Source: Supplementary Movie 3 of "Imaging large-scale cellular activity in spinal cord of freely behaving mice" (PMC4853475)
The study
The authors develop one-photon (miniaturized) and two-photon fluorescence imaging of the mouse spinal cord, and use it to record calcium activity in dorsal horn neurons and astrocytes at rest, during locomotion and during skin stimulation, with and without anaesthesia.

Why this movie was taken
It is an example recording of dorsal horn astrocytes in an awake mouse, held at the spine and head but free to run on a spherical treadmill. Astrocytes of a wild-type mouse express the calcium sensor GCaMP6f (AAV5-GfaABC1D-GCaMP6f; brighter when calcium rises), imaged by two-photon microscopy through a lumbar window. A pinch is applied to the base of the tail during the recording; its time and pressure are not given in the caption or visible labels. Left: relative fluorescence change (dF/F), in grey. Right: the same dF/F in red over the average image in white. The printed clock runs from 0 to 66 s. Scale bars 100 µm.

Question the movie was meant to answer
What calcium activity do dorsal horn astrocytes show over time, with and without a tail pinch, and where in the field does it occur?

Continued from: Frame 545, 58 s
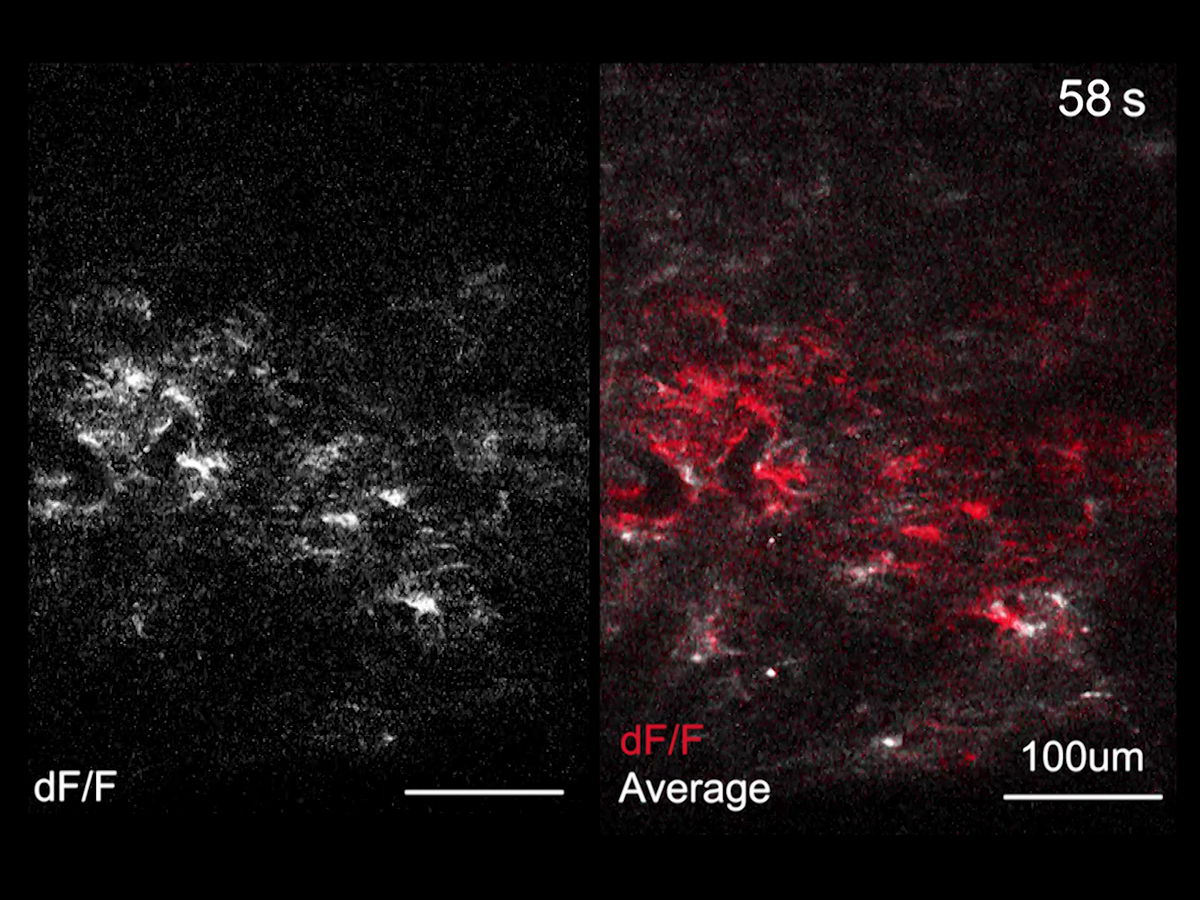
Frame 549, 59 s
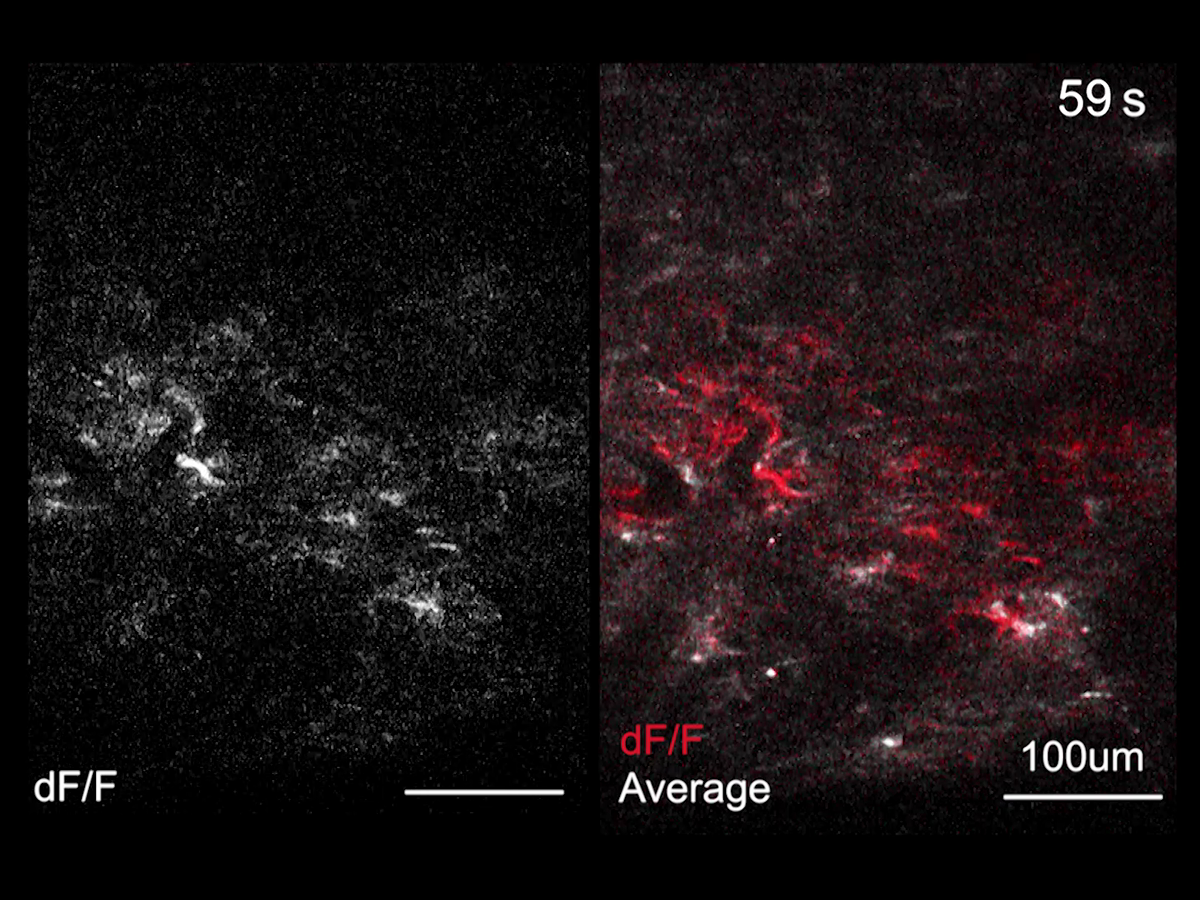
The astrocytes are now clearing calcium across most of the responding region, but not all at once. The probable soma above the tuft has lost more than half its peak, the sites around the 55 s streak are falling, and the ring-like cluster's patch is just past its maximum. With drive probably ending, SERCA uptake and extrusion would outpace store release at most sites. Individual sites fall by half in roughly a second, a plausible rate for astrocyte clearance, while the bright bodies show no shared loss of focus.

The tuft is an exception. Its side branches fade, leaving one sharp, thick process about 30 µm long on its edge, close to its brightest, so release probably continues there. Two more sites are still rising: a rounded patch between the neighbouring bright cell and the probable soma, and a curved process at the tuft's upper edge. The latest sites therefore peak about two seconds after the first neuropil, which keeps the staggered order. Two short processes, each about 15 µm long, also become clearer between the spot beside the streak and the ring-like cluster, as the haze around them clears.

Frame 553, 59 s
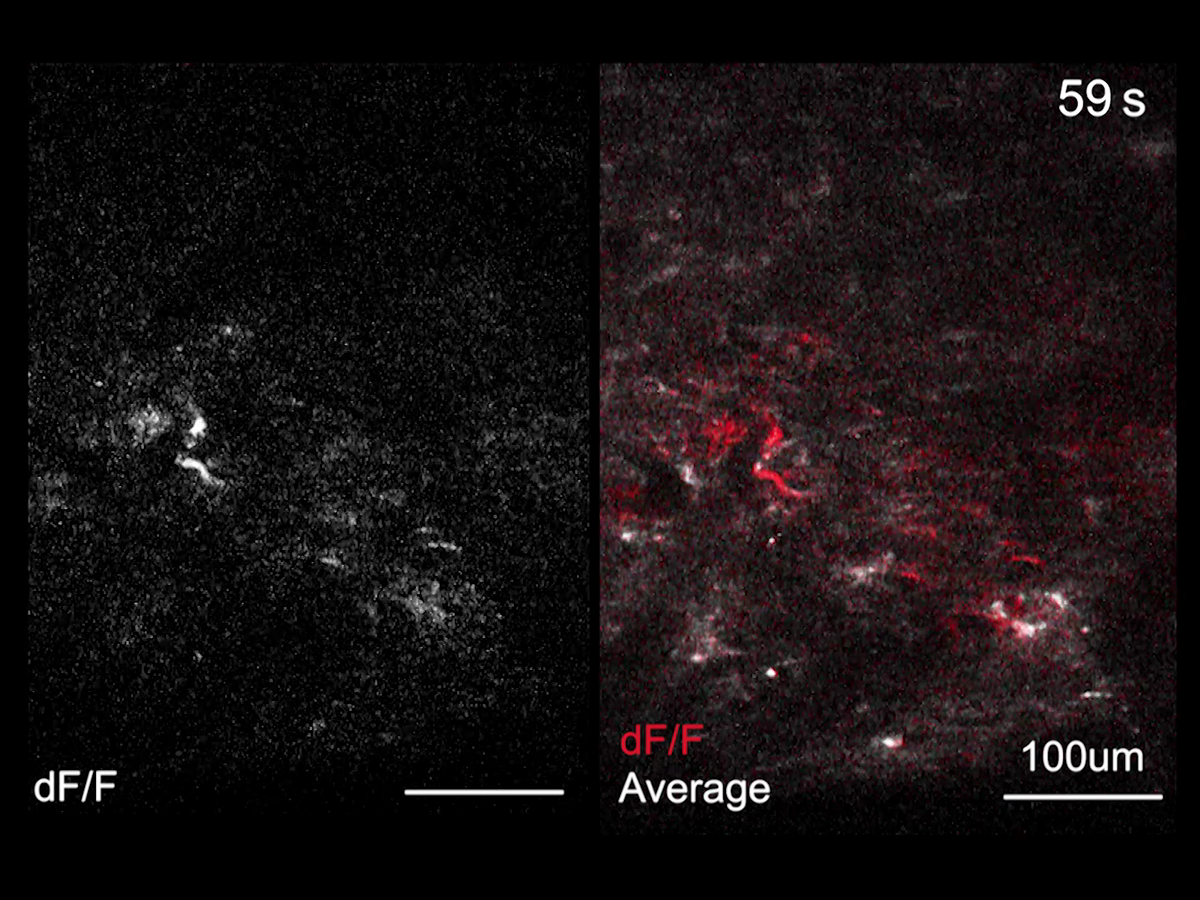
The astrocytes lose most of their remaining diffuse calcium signal, leaving it concentrated in one thick process on the tuft's edge, a spot close beside it, and a rounded patch about 20 µm across between the neighbouring bright cell and the probable soma. The fine processes around the tuft and the sites around the 55 s streak fade steadily, and the ring-like cluster's bright patch breaks into weaker grain. The two short processes nearby dim but remain recognisable.

The thick process is just past its peak, and the rounded patch has begun to dim. At the tuft's upper edge, about 25 µm from the thick process, a spot about 10 µm across strengthens on the curved process while the rest of that curve fades. It has been rising slowly for over two seconds, so it looks like a late-responding compartment rather than a structure newly brought into focus. The two may be segments of one cell, with store release persisting in thicker compartments as thin ones clear. The general fall, by half in about a second, is within reach of SERCA uptake and extrusion and needs no change of focus.

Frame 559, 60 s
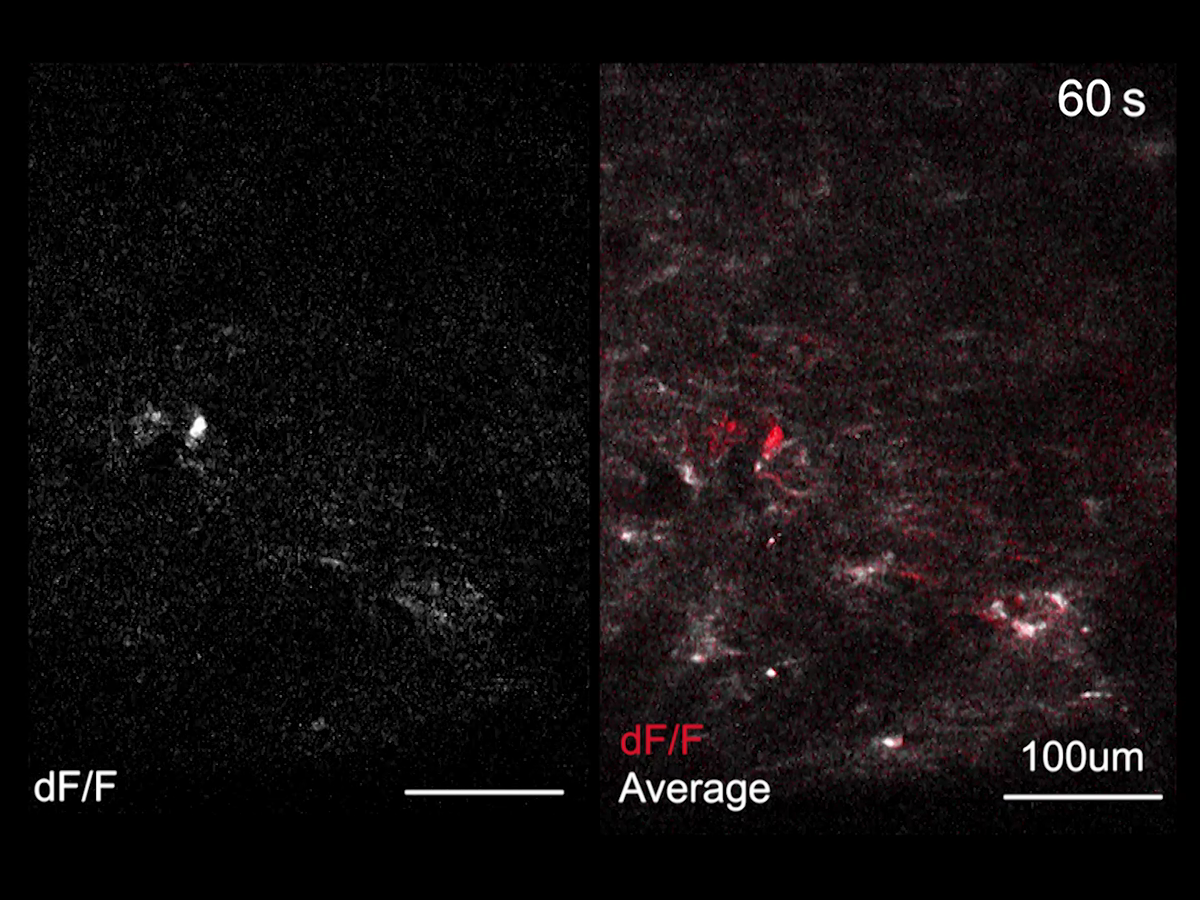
The astrocytes' remaining activity shrinks to essentially one compact site, as the thick process on the tuft's edge now loses its signal too. That process dims steadily to a faint outline, falling to about a third in some 0.6 s, while the spot at the tuft's upper edge fills out to about 15-20 µm long and reaches its maximum. Whichever structure holds the spot, perhaps a small soma or branch point, therefore runs on its own schedule: it is the last clear site to peak, about three seconds after the first neuropil. Continued store release there is the likeliest cause, because it has climbed gradually while the bright bodies elsewhere show no change of focus.

The rounded patch between the neighbouring bright cell and the probable soma persists but thins, and the ring-like cluster's edge fades to weak grain. One short process between the tuft and that cluster remains visible as a fine line. SERCA uptake and extrusion probably explain the general decline.

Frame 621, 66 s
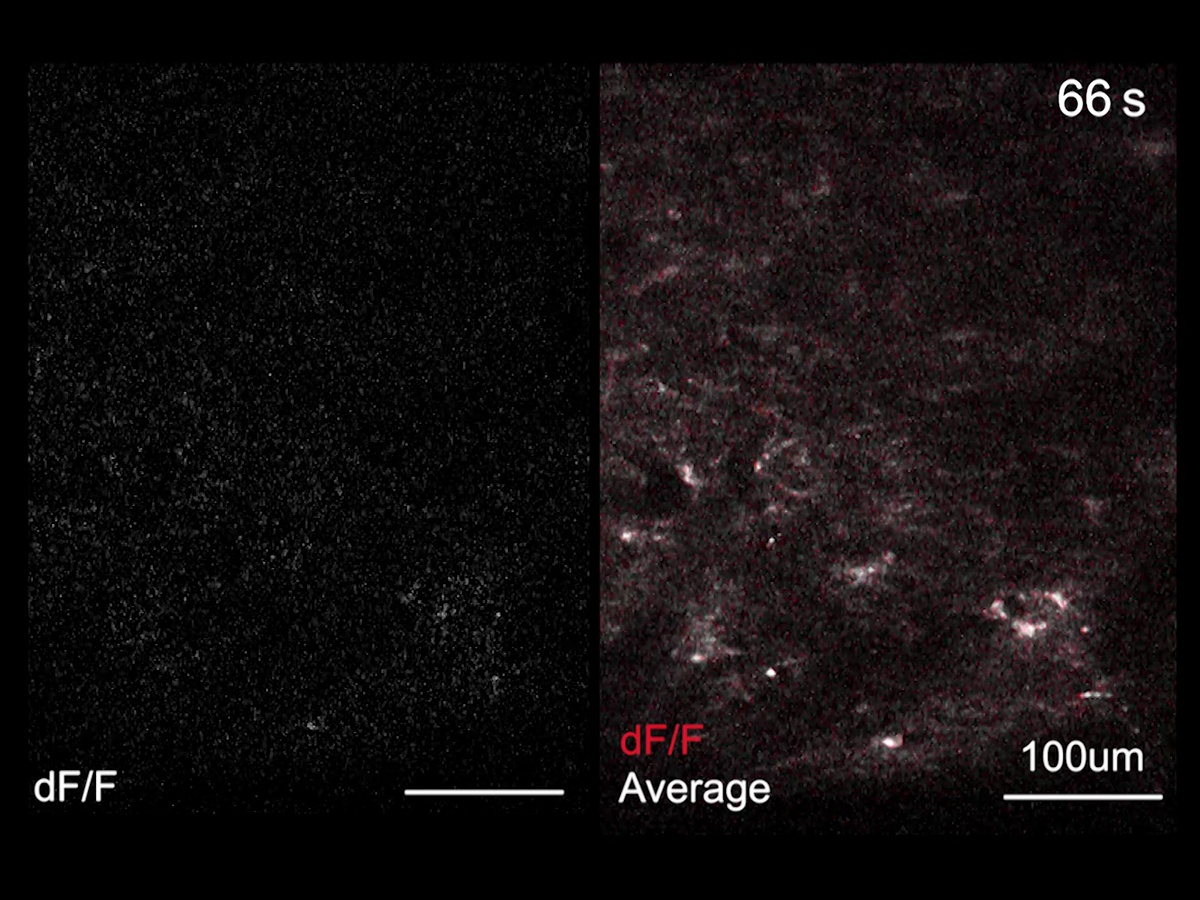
The astrocytes finish clearing calcium and return to sparse, local activity, about 7 s after the regional rise became obvious. The last compact site falls by half at about 61 s, becomes a small cluster of dim spots, and leaves only traces at 62-63 s. SERCA uptake and extrusion can explain that. The fine line near the ring-like cluster fades too, while the cluster keeps the weak grain it had before the pinch, which is probably noise.

With no running or pinch labelled, isolated events resume. A spot under 10 µm across is brightest at 63 s, some 60 µm from the last compact site. Another, about 20 µm from that site, is faint at 64 s, reaches about 15 µm across at 65 s and has gone by 66 s; it sits where a branch was active at 49 s, so the same small sites recur. Neither spreads, and the bright bodies stay steady, so both are probably branch microdomains.

Across the recording, the only regional rise followed combined pinch and running. The earlier labelled run evoked none, which favours a noxious contribution. Other work agrees: pinch excites astrocytes widely in the superficial dorsal horn, and running alone does not (PMC10030868). One trial cannot prove it here.

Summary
Dorsal horn astrocytes wrap synapses and respond to transmitters over seconds, in other work largely through Gq-coupled receptors and store release. Here, GCaMP6f shows them mostly quiet from 0 to about 50 s, with brief events of roughly 5-20 µm at scattered sites, some of which recur. A labelled run at 14-20 s added only local activity. At 12-15, 23 and 53-56 s the bright bodies dimmed together, so the cord probably moved and some flickers then are focus changes. The pinch label appeared at 52 s, with the mouse already running. About 3 s later calcium climbed in diffuse fine processes over more than 100 µm, and kept rising after both labels had gone. It covered nearly 40% of the field at 58 s, in thick branches, probable somata, one edge of the ring-like cluster and, weakly, the central cell. Sites peaked at different times over about three seconds, without a clear travelling front, so staggered responses to shared input, perhaps nociceptive transmission plus noradrenaline, are likelier than a wave. Each fell by half in about a second; traces lasted until 63 s, and sparse local events resumed by 66 s.

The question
Partly answered. Without a pinch, astrocytes show sparse, brief events confined to single branches or sites, and many frames, such as 42 s, show none. After the pinch label, they show one regional rise lasting several seconds. It begins in neuropil around the tuft and the neighbouring bright cell (55-56 s), then shows in larger branches and reaches the central cell and the ring-like cluster's edge (58 s); the top of the field rises very little. The 66 s frame shows recovery. The time course and place are clear, but the cause is not. Running overlapped the only pinch. The earlier run evoked no regional rise, and in other work pinch without running excites dorsal horn astrocytes after about 3.3 s, whereas running alone evokes no concerted rise in the superficial dorsal horn (PMC10030868). Together these favour a noxious contribution without proving it.

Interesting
First, calcium appears in diffuse fine processes (56 s) before thick branches and a probable soma (57-58 s). Fine processes may sense input first and recruit stores in larger compartments. Low to moderate confidence, because the cord was returning to focus over the same second. Test: fast volumetric imaging with a static reference fluorophore, with and without IP3R2.

Second, recruitment is graded and staggered: the neuropil below the neighbouring bright cell leads, a compact site at the tuft's upper edge peaks about three seconds later, and the central cell reaches only about three times its resting level. Territories may differ in input or receptors, perhaps following the tail's sensory map. Fairly sure of the late order, less of the early order while the cord was displaced, and unsure of the cause. Test: repeat pinches at tail and hindpaw, then apply noradrenaline to check every cell's capacity to respond.

Third, one branch above the tuft brightens at 16, 39 and 51-52 s, with and without running, while the bright bodies stay in focus. Such sites may be favoured points of calcium release, set by local stores or by an active synapse. Moderately sure, from one recording. Test: record longer with motion correction, map recurrent sites, and block synaptic transmission or store release locally.

